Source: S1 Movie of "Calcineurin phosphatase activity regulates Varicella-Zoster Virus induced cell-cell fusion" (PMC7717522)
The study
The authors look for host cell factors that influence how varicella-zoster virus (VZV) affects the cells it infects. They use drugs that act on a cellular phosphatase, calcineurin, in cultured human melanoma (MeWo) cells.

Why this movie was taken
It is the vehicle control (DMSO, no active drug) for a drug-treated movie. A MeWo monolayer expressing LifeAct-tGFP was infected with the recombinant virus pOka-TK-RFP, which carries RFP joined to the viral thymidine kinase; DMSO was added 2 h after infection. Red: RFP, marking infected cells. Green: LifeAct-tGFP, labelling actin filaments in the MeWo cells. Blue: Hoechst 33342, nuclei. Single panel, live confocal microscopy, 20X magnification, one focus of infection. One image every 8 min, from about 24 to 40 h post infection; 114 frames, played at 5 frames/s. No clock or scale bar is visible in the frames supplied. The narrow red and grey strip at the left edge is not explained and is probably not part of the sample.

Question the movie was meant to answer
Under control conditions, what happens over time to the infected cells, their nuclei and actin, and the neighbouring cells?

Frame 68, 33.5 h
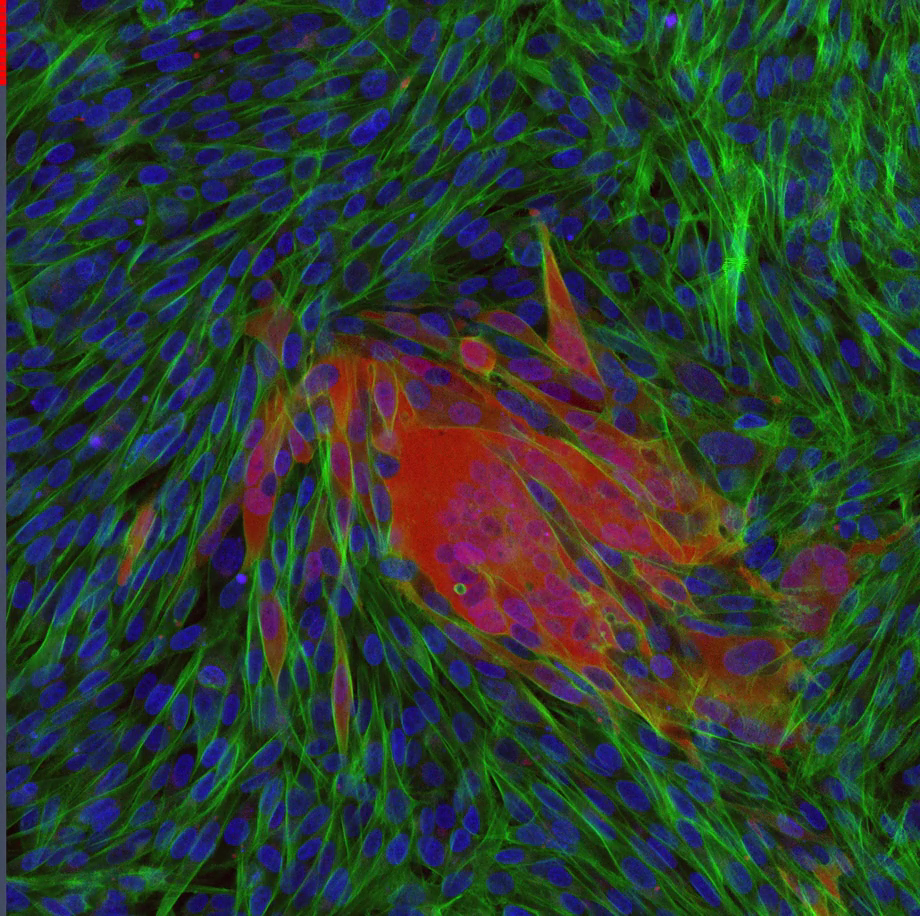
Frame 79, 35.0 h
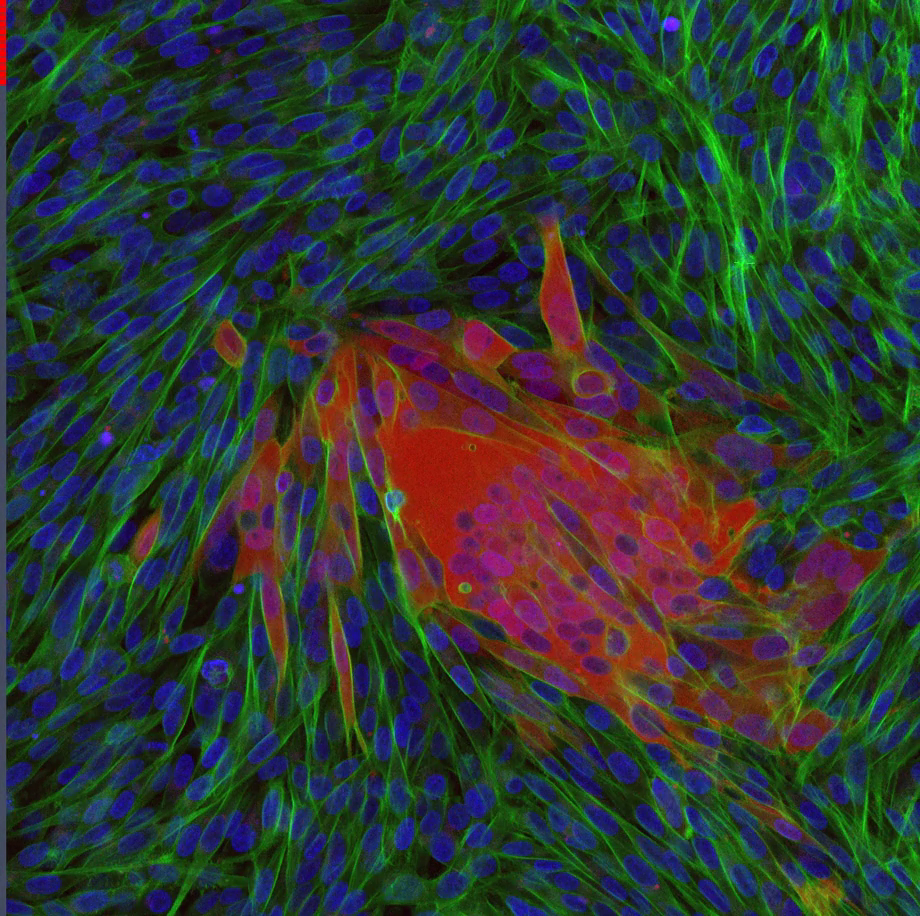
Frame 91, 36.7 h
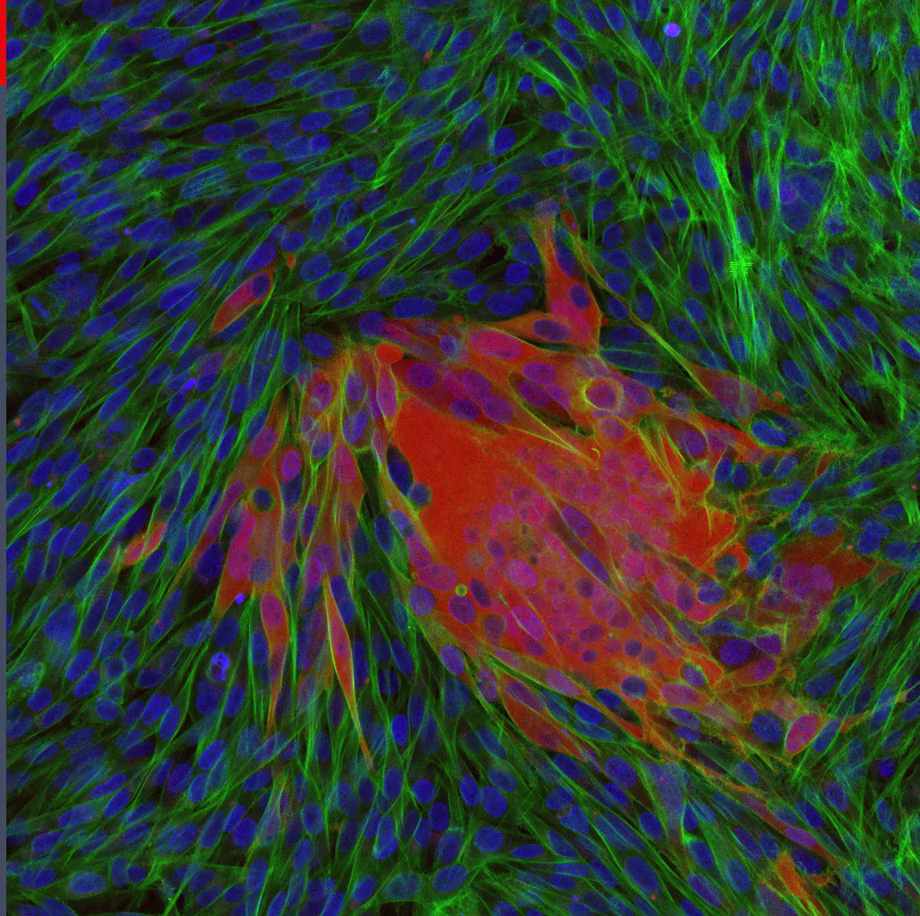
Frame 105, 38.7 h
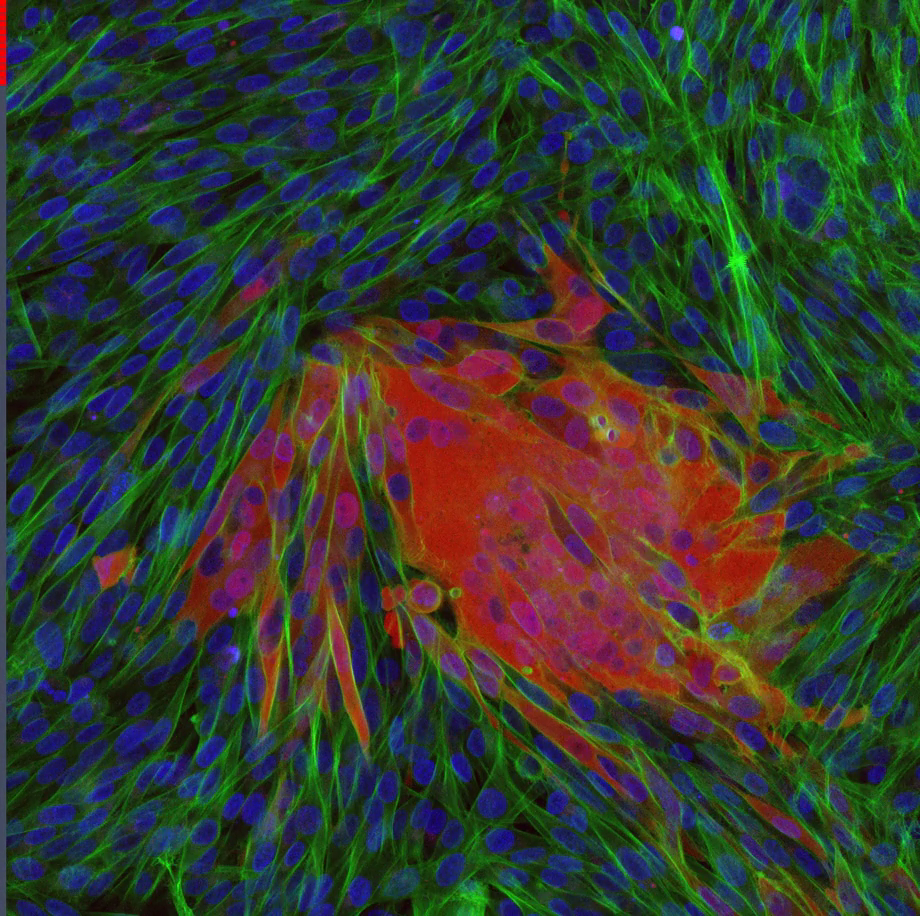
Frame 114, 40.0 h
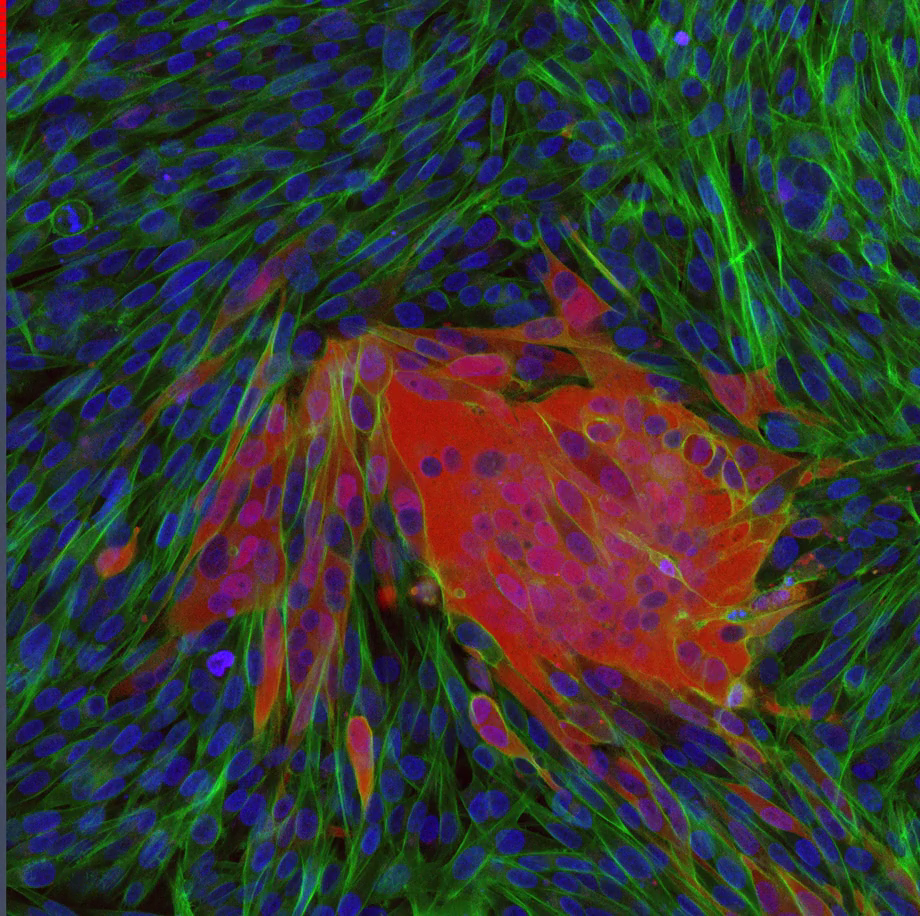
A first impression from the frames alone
Already infected neighbours may fuse less readily than RFP-negative neighbours. Seen: the clearest one-interval RFP fills (24.1, 25.6, 37.2 h) involve RFP-negative recipients. In contrast, a strongly RFP-positive angular cell above the syncytium is distinct from about 33.5 h and still outlined at 40.0 h, and several RFP-rich left-fan cells also keep borders. Known: some alphaherpesviruses have mechanisms that restrain fusion between infected cells. Inference: cells with established VZV expression might become poor fusion partners, so the syncytium would preferentially recruit fresh, uninfected cytoplasm. There is a strong detection bias, since a fill is only visible when the recipient is dark, and border overlap is possible.

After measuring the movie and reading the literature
Red neighbours of the syncytium: fusion preference unproven
Three bright infected cells kept their outlines near the giant fused cell for hours, but another red cell did fuse with it, and fusion events are too few to tell whether infected neighbours fuse less than uninfected ones.

The first reader proposed that cells already infected with varicella-zoster virus fuse less readily with the syncytium than uninfected neighbours. The decisive test, fusion per contact hour with a reporter independent of viral RFP, cannot be done on this movie, and the substitute I ran does not decide the matter.

What is there: three bright cells that I followed by eye, three of three, kept actin outlines to the end. They are an angular cell above the syncytium (f66-114, 6.4 h, red equal to the syncytium) and two spindles in the left fan (about 5 h). Abrupt fills of dark or near-dark cells at 25.6 and 37.2 h are also real.

What weakens the argument: the angular cell is separated from the main syncytium for most of its record by dimmer outlined cells, so contact is not shown. The two spindles crossing the centre are the least red bodies there, and so are not examples of infected cells refusing to fuse.

One clear event goes the other way. A red cell at the upper edge, at about 0.6-0.7 of syncytium redness and with its own actin border for at least f66-83, filled to syncytium level by f86 as the border vanished. This single case rules out an absolute block for moderately red cells. It says nothing about relative rates, and whether its red came from its own infection is untested.

Rates: automated tracking gave 2 events in 330 cell-frames for RFP-low and 8 in 656 for RFP-positive neighbours. On inspection I accept six of the ten, three into dark and three into dim red cells. The ratio then moves from 2.0 to 0.50, with an interval of 0.07-3.8. Adding the hand-found event, which the tracker missed, gives 0.67. The data are compatible with a several-fold effect in either direction. The pimecrolimus movie also contains bright outlined cells, but its rates suffer the same ambiguity and it is not a replicate.

The best account is selection: fills are easiest to see in dark recipients, and standing red cells are noticed without proof of contact. A restriction limited to very bright cells remains possible.

The paper describes incorporation of newly contacted cells and counts nuclei; Fig 5 stills show red cells beside red syncytia. It does not compare partners in the passages read. The nearest VZV paper opened concerns gH control of syncytia; superinfection exclusion papers concern incoming virions. I label the proposed preference not real in the sense of not demonstrated.

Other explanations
1. Infected cells in general fuse less readily, as a reduced rate (reader's claim). For: 3 of 3 bright persisters; hand-checked ratio 0.50. Against: 1 clear RFP-positive fusion; interval includes 1; automated ratio 2.0. About 10%.
2. Only very bright, late cells resist fusion. For: the same 3 cells, and bright rimmed cells in S2. Against: contact not shown; 3 cells; their fusion gives no filling signal. About 15%.
3. Overlap or out-of-plane cells. Likely for the central spindles and part of the 0.25-0.55 class; unlikely for the f86 cell, which had an actin border and uniform red.
4. Partial RFP transfer before full fusion, making a recipient look infected. Could explain dim recipients, including the f86 cell; not excluded.
5. Acquisition fault: no red saturation in sampled frames and no near-identical consecutive frames. Rejected.

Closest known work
Nearest on VZV fusion: PMC4038623 (opened, passages). Same: wild-type VZV syncytia in melanoma cells; it describes fusion between infected cells and its restraint by the gH cytoplasmic domain. Different: no comparison of infected and uninfected partners.
Nearest on the idea of refractory infected cells: PMC10950026 (opened, passages), HSV-1 gD removes nectin1 and blocks superinfection; and PMC9241892 (opened, passages), PRV exclusion at virion entry/fusion. Both concern incoming virions, not cell-cell fusion, and not VZV.
PMC8472851 (opened, passages): HSV-1 review; gK and gM as fusion modulators.
PMC7717522 (source): see above.
Left as new: nothing demonstrated; the VZV partner-status question itself was not found answered in these title/abstract searches.

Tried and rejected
Withdrawn from my first draft: the automated ratio of 2.0 as evidence against the claim. Hand checking accepted 6 of 10 events, moved 2 to the dark class, and turned the ratio to 0.50, also uninformative. The S2 rate (p=0.05) is not used, because many recipients look dark or overlapped. The 0.55-0.70 class (15/589) was excluded: small fluctuations near threshold can score as events. The patch-jump detector gave 110 hits, many from moving cells or nuclei. Apparent joining of red bodies in S2 was judged by eye, without a marked fusion frame, and is not counted.

